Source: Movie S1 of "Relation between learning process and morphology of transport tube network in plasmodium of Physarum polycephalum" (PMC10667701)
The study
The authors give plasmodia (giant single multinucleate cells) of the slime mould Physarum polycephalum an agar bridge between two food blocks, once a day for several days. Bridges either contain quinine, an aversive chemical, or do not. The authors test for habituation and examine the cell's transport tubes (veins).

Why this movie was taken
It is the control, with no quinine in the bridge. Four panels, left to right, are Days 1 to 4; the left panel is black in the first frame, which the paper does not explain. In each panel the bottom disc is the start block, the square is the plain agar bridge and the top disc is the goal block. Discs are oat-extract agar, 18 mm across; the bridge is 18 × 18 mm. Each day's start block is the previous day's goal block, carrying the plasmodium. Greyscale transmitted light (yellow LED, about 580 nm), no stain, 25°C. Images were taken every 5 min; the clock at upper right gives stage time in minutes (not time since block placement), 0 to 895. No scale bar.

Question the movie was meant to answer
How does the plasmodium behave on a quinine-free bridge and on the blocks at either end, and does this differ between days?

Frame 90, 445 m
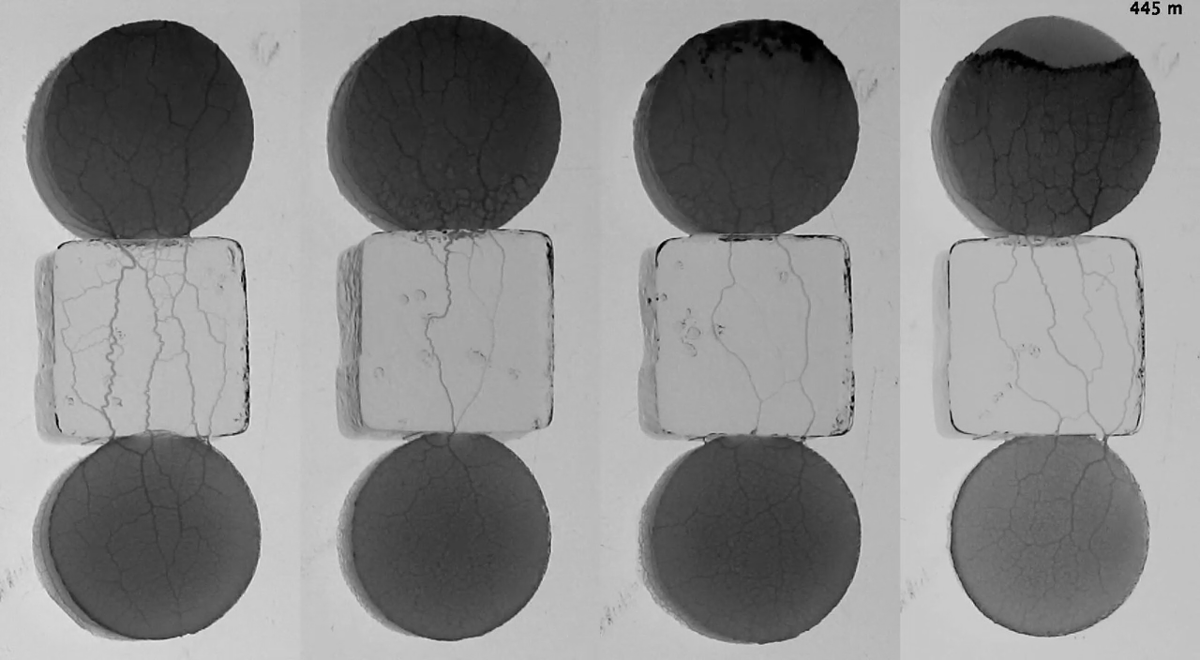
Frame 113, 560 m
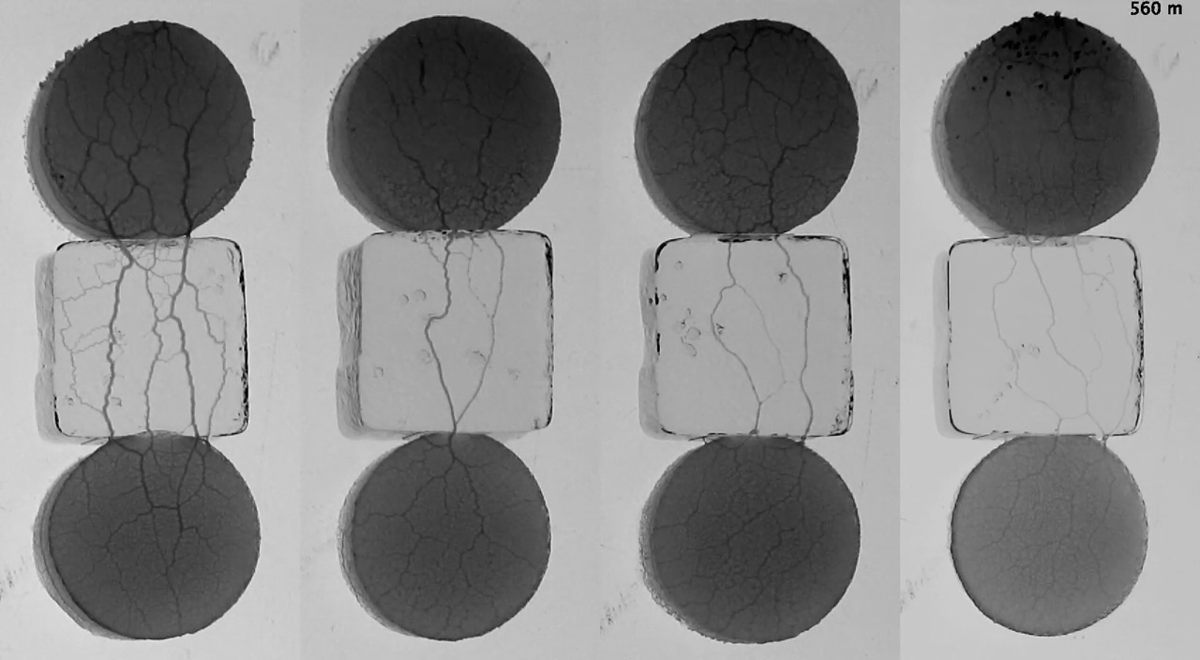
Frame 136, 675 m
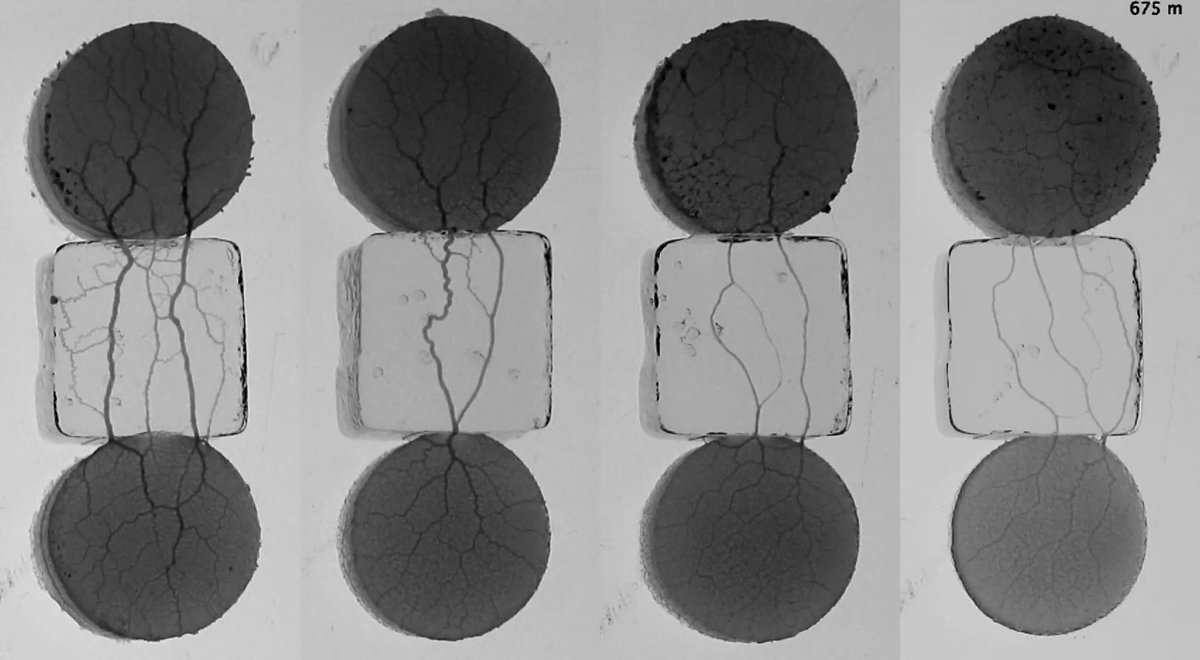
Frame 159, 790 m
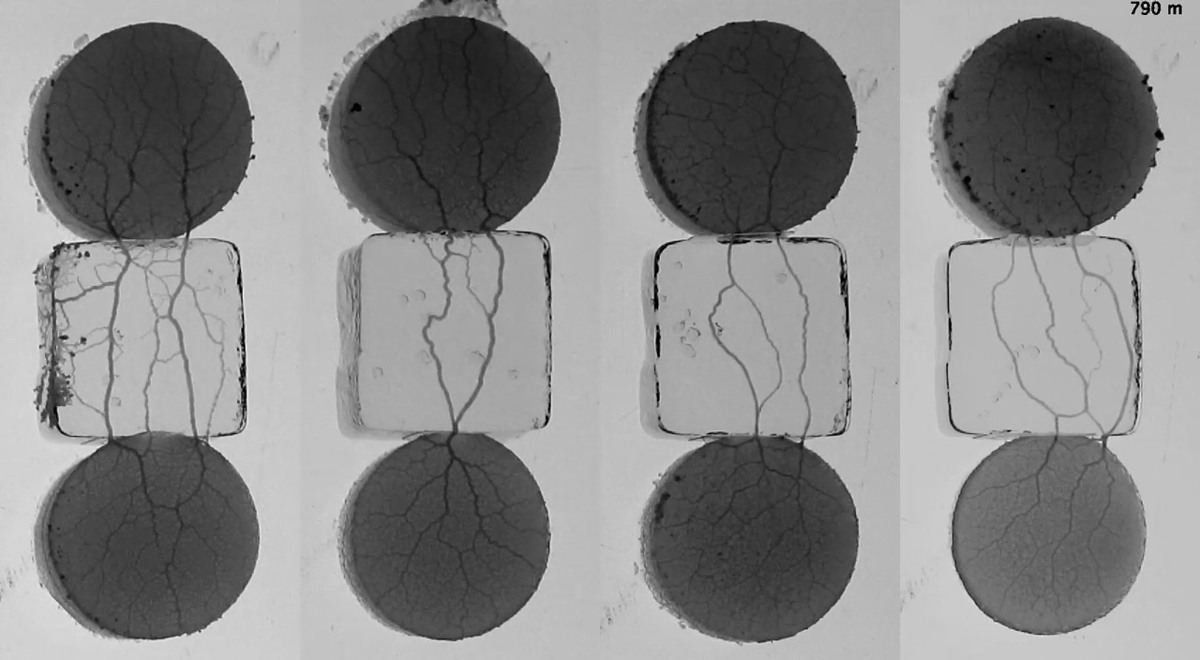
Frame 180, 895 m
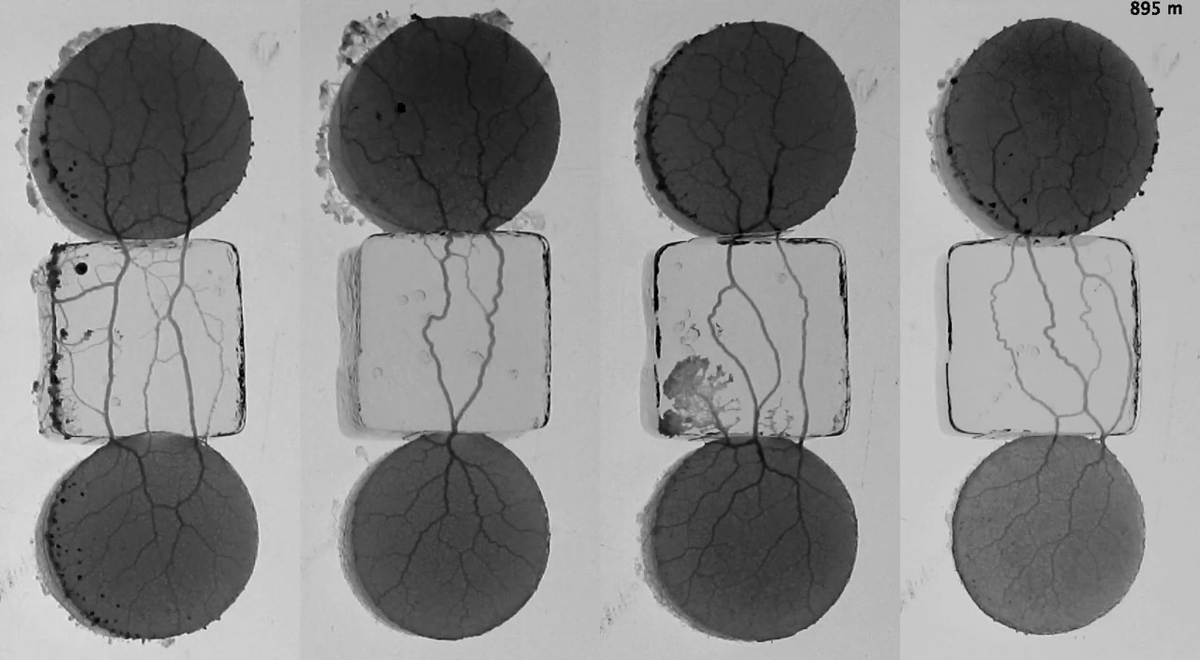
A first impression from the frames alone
Trunks tend to straighten when a new outgrowth takes hold. Seen: Day 1 trunks are wavy at 445-485 m. Knobs line the far goal margin from about 500 m and the trunks are much smoother by 585-610 m. Day 2's kinked trunk narrows and smooths as its outer fringe becomes lasting (about 700-790 m), though a kink remains at 895 m. The notes record a Day 3 vein straightening by about 860 m as a fan opens on the bridge. Day 4, with little outgrowth, becomes wavier late. Inference: an advancing front may draw protoplasm or cortex out and restore axial tension, while a blocked front lets veins go slack. Waviness would then report the network's mechanical state. The match is loose, and Day 1 thickens while Day 2's trunk thins.

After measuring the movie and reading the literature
Slime mould veins turn wavy when they swell
In one slime-mould movie, veins crossing a bridge repeatedly turn wavy and straighten, usually waviest when darkest, and straightening is not reliably linked to new outgrowths.

The strongest limit first: no tension or pressure was measured, frames every 5 min alias the roughly one-minute contraction rhythm, and artificially widening a fixed vein can reproduce the Day 1 coupling slopes. Mechanism is therefore inference.

The first reader saw something real on Day 1. All three main trunks are finely wavy at 400-450 min and smooth by about 600 min; the left trunk's excess length falls from 7% to 2%. Drift and repeated frames do not explain it.

The rule built on it fails. On Day 1 only small knobs accompany straightening; the bridge fan comes at about 695 min. On Day 2 the kinked trunk thins, as reported, but smooths only briefly, and its neighbour doubles its waviness while the fringe spreads. On Day 3 the right trunk straightens after the fan emerges, but the left grows wavier. Day 4 straightens near 620 min with goal-surface knobs only. Changes in waviness match a trunk's own day's outgrowth no better than another day's: +0.18 against +0.18, or +0.06 against +0.13 with knobs included.

Other movies are mixed. In S5 the intact trunk straightens as an outgrowth opens, then kinks strongly; the cutoff panel straightens at the same time without bridge outgrowth. In S2 a trunk coils behind a stalled front, which favours the reader, yet remains coiled as the front advances on to the goal.

What remains is a faster relation. In 9 of 10 S1 trunks, waviness and optical density rise and fall together from frame to frame (nine retained traces, mean rho 0.54; other-day placebo -0.04). The tenth, poorly tracked, has the opposite sign. Measuring shape and density in different halves of a vein preserves the relation in 15 of 18 tests, and all six same-day pairs change together. Contrast change alone gives nothing in five of five trunks; widening leaves two trunks clear, one partly, two not. The slow relation is mixed.

A simple account is that a tube held at its ends lengthens as it fills or relaxes and bows sideways. Some trunks that stay thick later lose slack, perhaps by remodelling. The paper notes cytoplasm moving back and forth between blocks, but not waviness in what I read; Figs 9B and 3A print wavy and later smooth trunks uncommented, the latter beside large fans, so a slow contribution of outgrowth stays possible. Pressure buckling is known for arteries, and Physarum radius dynamics are studied. Second-scale imaging and cut recoil would decide.

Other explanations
(1) Outgrowth restores axial tension. For: S1 Day 1 knob timing, Day 3 right after the fan, S5 intact, coiling behind the stalled S2 front, waviness negatively related to outgrowth level on Day 1 (left -0.87), and the paper's Fig. 3A, with Day 2 trunks smooth beside large fans at 1275 min. Against: Day 2 right and Day 3 left get wavier, Day 4 and S5 cutoff straighten without rim or bridge outgrowth, S5 re-kinks, own-day = placebo with and without knobs. As a general rule 0.1; as a contributor to single episodes 0.3. (2) Tracing width artefact behind the fast coupling: not excluded for D1left and D1right, partial for D3right, excluded for D2left and D4mid; frames show real shape change. As the whole cause 0.15. (3) Slow coarsening alone: fits Day 1, not re-waving or minute-scale reversal; 0.1. (4) Agar drying or slow bridge shrinkage: drift mostly under 1 px, reversals both ways; 0.05, could add late slack. (5) Shared optics within a panel giving synchrony: other-day panels cannot rule this out; contrast test argues against it; 0.05.

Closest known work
Nearest opened in this organism: PMC10234634 (Marbach 2023; passages), vein radius dynamics under shear and network resistance; same spontaneous vein reorganisation, but the passages found do not treat lateral shape. Nearest opened for the mechanism: PMC8414815 (Seddighi and Han 2021; passages), which states that long vessels buckle into tortuous shapes when lumen pressure exceeds a critical value; its reference list includes buckling within soft surrounding tissue and off-loading of longitudinal tension inducing tortuosity. Same idea, different system: elastic arteries, not a contractile cell on agar. Abstracts only: PMC13635908 (circumferential actin in Physarum tubes), PMC7810851 (network topology). From memory, untested: older work on longitudinal and radial contraction of Physarum strands. Left as new: a time course of reversible vein waviness in an intact plasmodium and its minute-scale coupling to vein density. Five searches, open-access titles and abstracts only.

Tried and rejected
Waviness level against outgrowth level: Day 1 left -0.87, but Day 2 +0.49 and +0.58, Day 3 left +0.51; shared trends, not evidence. Differenced outgrowth with and without knobs equals placebo. Knob detector also picks up thick veins and the advancing front. Wavelength set by thickness: lambda-width rho from -0.64 to +0.55, no rule. First tracer failed on D3left and D2right and was replaced. D4right dropped for mistracking, with opposite sign (-0.36). C5int_right mistracked; S2 coil invalid after about 575 min. Synthetic widening test came out partly against the fast coupling.

